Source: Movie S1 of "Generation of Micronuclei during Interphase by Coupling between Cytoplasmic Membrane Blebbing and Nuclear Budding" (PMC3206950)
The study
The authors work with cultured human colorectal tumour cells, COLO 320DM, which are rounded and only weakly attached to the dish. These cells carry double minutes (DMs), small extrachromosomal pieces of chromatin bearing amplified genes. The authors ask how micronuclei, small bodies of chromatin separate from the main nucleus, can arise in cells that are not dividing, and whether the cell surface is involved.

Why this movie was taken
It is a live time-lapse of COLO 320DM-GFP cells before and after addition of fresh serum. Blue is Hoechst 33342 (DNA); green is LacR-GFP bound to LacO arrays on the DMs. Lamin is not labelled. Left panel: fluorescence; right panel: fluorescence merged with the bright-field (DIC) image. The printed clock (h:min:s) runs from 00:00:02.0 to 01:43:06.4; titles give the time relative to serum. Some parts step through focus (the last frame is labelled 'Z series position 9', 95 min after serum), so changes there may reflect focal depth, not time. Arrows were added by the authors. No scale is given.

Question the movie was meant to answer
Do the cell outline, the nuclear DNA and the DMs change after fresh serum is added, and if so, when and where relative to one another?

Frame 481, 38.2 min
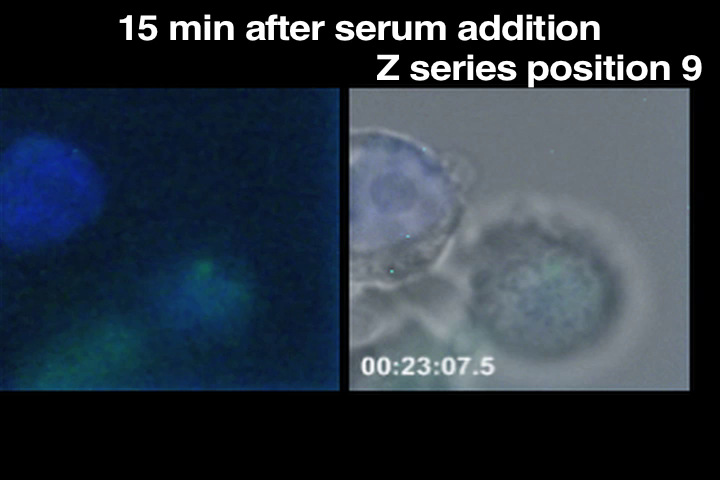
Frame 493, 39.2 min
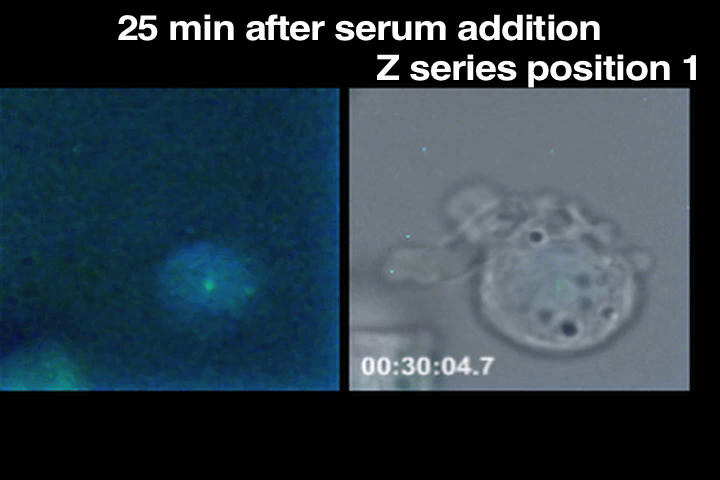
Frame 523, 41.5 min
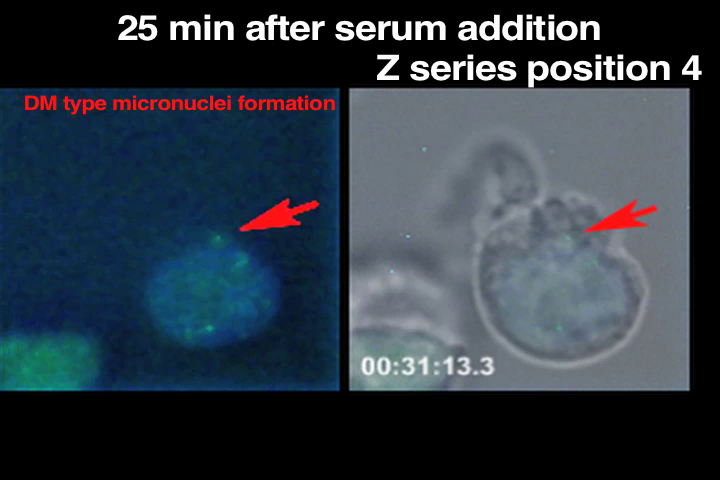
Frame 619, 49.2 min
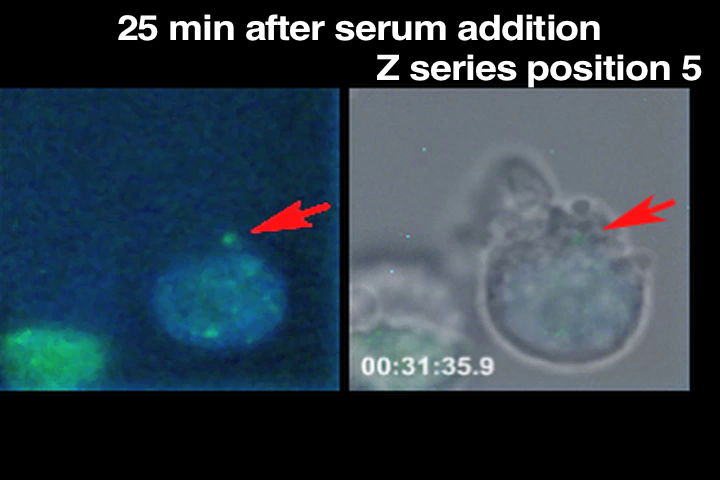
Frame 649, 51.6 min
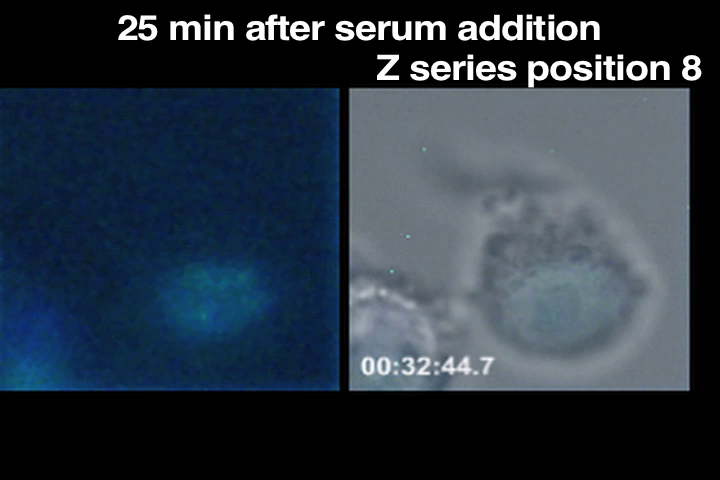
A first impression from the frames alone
A DM focus appears outside an interphase nucleus on the blebbing side, within a window of about ten minutes. Seen: at 15 min after serum (clock 21:35, position 5) all LacR-GFP foci lie within the rounded Hoechst body. At clock 31:13 and 31:36 a focus lies just outside it, under the newly crowded blebs, with a Hoechst-poor gap at position 5. Chromatin stays diffuse, so this is not mitotic lagging. Inference: surface force or cytoplasmic pressure helped a peripheral DM bud out. The exit itself fell between scans, and envelope separation cannot be judged.

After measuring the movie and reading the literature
Tagged tumour DNA leaves nucleus beneath cell-surface blebs
In one non-dividing tumour cell (1 of 1 followed), a spot of extra gene-bearing DNA not seen outside the nucleus up to 15 minutes after fresh serum lies at or just beyond its edge at 25 minutes and clearly outside from 35 minutes, on the blebbing side; the authors label and publish this same event.

Double minutes are small pieces of chromatin without centromeres, known in these cells to form micronuclei by lagging in mitosis. The first reader noticed one leaving an undivided nucleus beneath surface blebs. It is real, but it is one event in one cell and it is the authors' own result.

What is untested comes first. There is no lamin label, mock addition or inhibitor, and the exit itself was not imaged. Whether blebs or pressure drew the chromatin out is inference.

The movie holds eleven nine-position stacks ten minutes apart. I measured how far each GFP focus lies beyond the nuclear footprint after aligning the sections. A focus more than five pixels out, at one angle in three or more positions, occurs in 0 of 3 stacks up to 15 minutes, 0 of 1 at 25 minutes and 7 of 7 from 35 to 95 minutes. At 25 minutes the arrowed focus is bright (signal to noise 23) and looks separate at position 5, but its margin of 4.0 pixels is matched by rim foci on the far side: 3.2 in the same stack and 4.5 at 35 minutes. The picture agrees with exit between 15 and 25 minutes, but the measurement secures it only between 15 and 35.

The reported Hoechst-poor gap is shallow: 104 in the gap, 108 at the focus, 132 in the nucleus and 79 background. An attached bud is as good a description at that time, and would fit the stalks in the paper's lamin-labelled cells. Late on, Hoechst at the focus is near background, so its DNA content is not shown by this movie alone.

The nucleus remains one rounded body, so mitotic lagging within the window is not the explanation. A focus hidden earlier by the nucleus is unlikely, not excluded.

Bleb coupling is weaker than the side-match suggests. Large blebs at 5 minutes came with no exit, and in the paper's fixed cells 34 of 231 large blebs held a bud at 10 minutes. Against coincidence, unstimulated cells formed one interphase micronucleus in 190 cell-hours, but this cell was selected for display.

The movie titles these frames 'DM type micronuclei formation'; Figure S3 prints the cell before and after; Figure 7E draws the sequence; the text gives the mechanism. Interphase buds were also reported in HeLa. Only a delay beyond the abstract's 1-10 minutes is unremarked, and one cell cannot make that a finding.

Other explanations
1. Already outside but hidden against, above or below the nucleus until rotation exposed it (10%). For: coarse z, drifting nucleus, changing focus angle, 25 min margin within null. Against: full stacks show 0 of 3 before 25 min. The detector could miss a focus lying directly above or below in projection. A micronucleus from an earlier mitosis, uncovered late, belongs here; Fig 1E shows that route in these cells.
2. At 25 min a nuclear bud still attached, not a separate micronucleus (about 60% at that time; compatible with the best explanation). For: shallow Hoechst gap, edge contact at position 4, nub at position 6. Against complete separation later: nothing; but an unseen thin stalk cannot be excluded.
3. GFP aggregate without DM DNA, or defocus/compression (5%). For: Hoechst at the focus is near background at 85 min. Against: SNR up to 24 and several positions in 7 of 7 late stacks.
4. Serum, light or Hoechst stress causes both blebs and exit independently: not excluded. Conditioned medium induced no large blebs (Fig 3C), but exit was not tested live.

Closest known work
Nearest opened paper: PMC3206950 (source), same cell, event and interpretation, with lamin evidence this movie lacks. Left as new: nothing beyond an unremarked delay in one cell.
PMC2851613 (opened at passages): interphase nuclear buds in HeLa H2B-GFP under hydroxyurea, and a mention of DM micronuclei extruded by blebbing as work in preparation; different cells and stimulus, no DM label.
PMC12583611 (not opened, abstract only): nuclear rupture and chromatin leakage in confined migration; different force, no DMs.
PMC12857182 (not opened, abstract only): ecDNA entering micronuclei through mitosis; different route.

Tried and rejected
Otsu segmentation failed in dim slices and reported panel-edge peaks; discarded. Pre-serum hits at SNR 48-76 in a check are the printed 'LacR-GFP' label. The unaligned union in a check found no outside focus at 25 min because the cell drifts between slices and the union is too large; the aligned union recovers it, but only at 4.0 px. The 25 min margin as proof of exit was rejected: far-side rim foci reach 10.0/3.2 and 13.4/4.5 px. Isolated hits at one position (for example 65 min, position 1, 113 deg, SNR 6) were treated as noise. The DIC texture map is confounded by the neighbour and also raised at 5 min without exit; rough only.

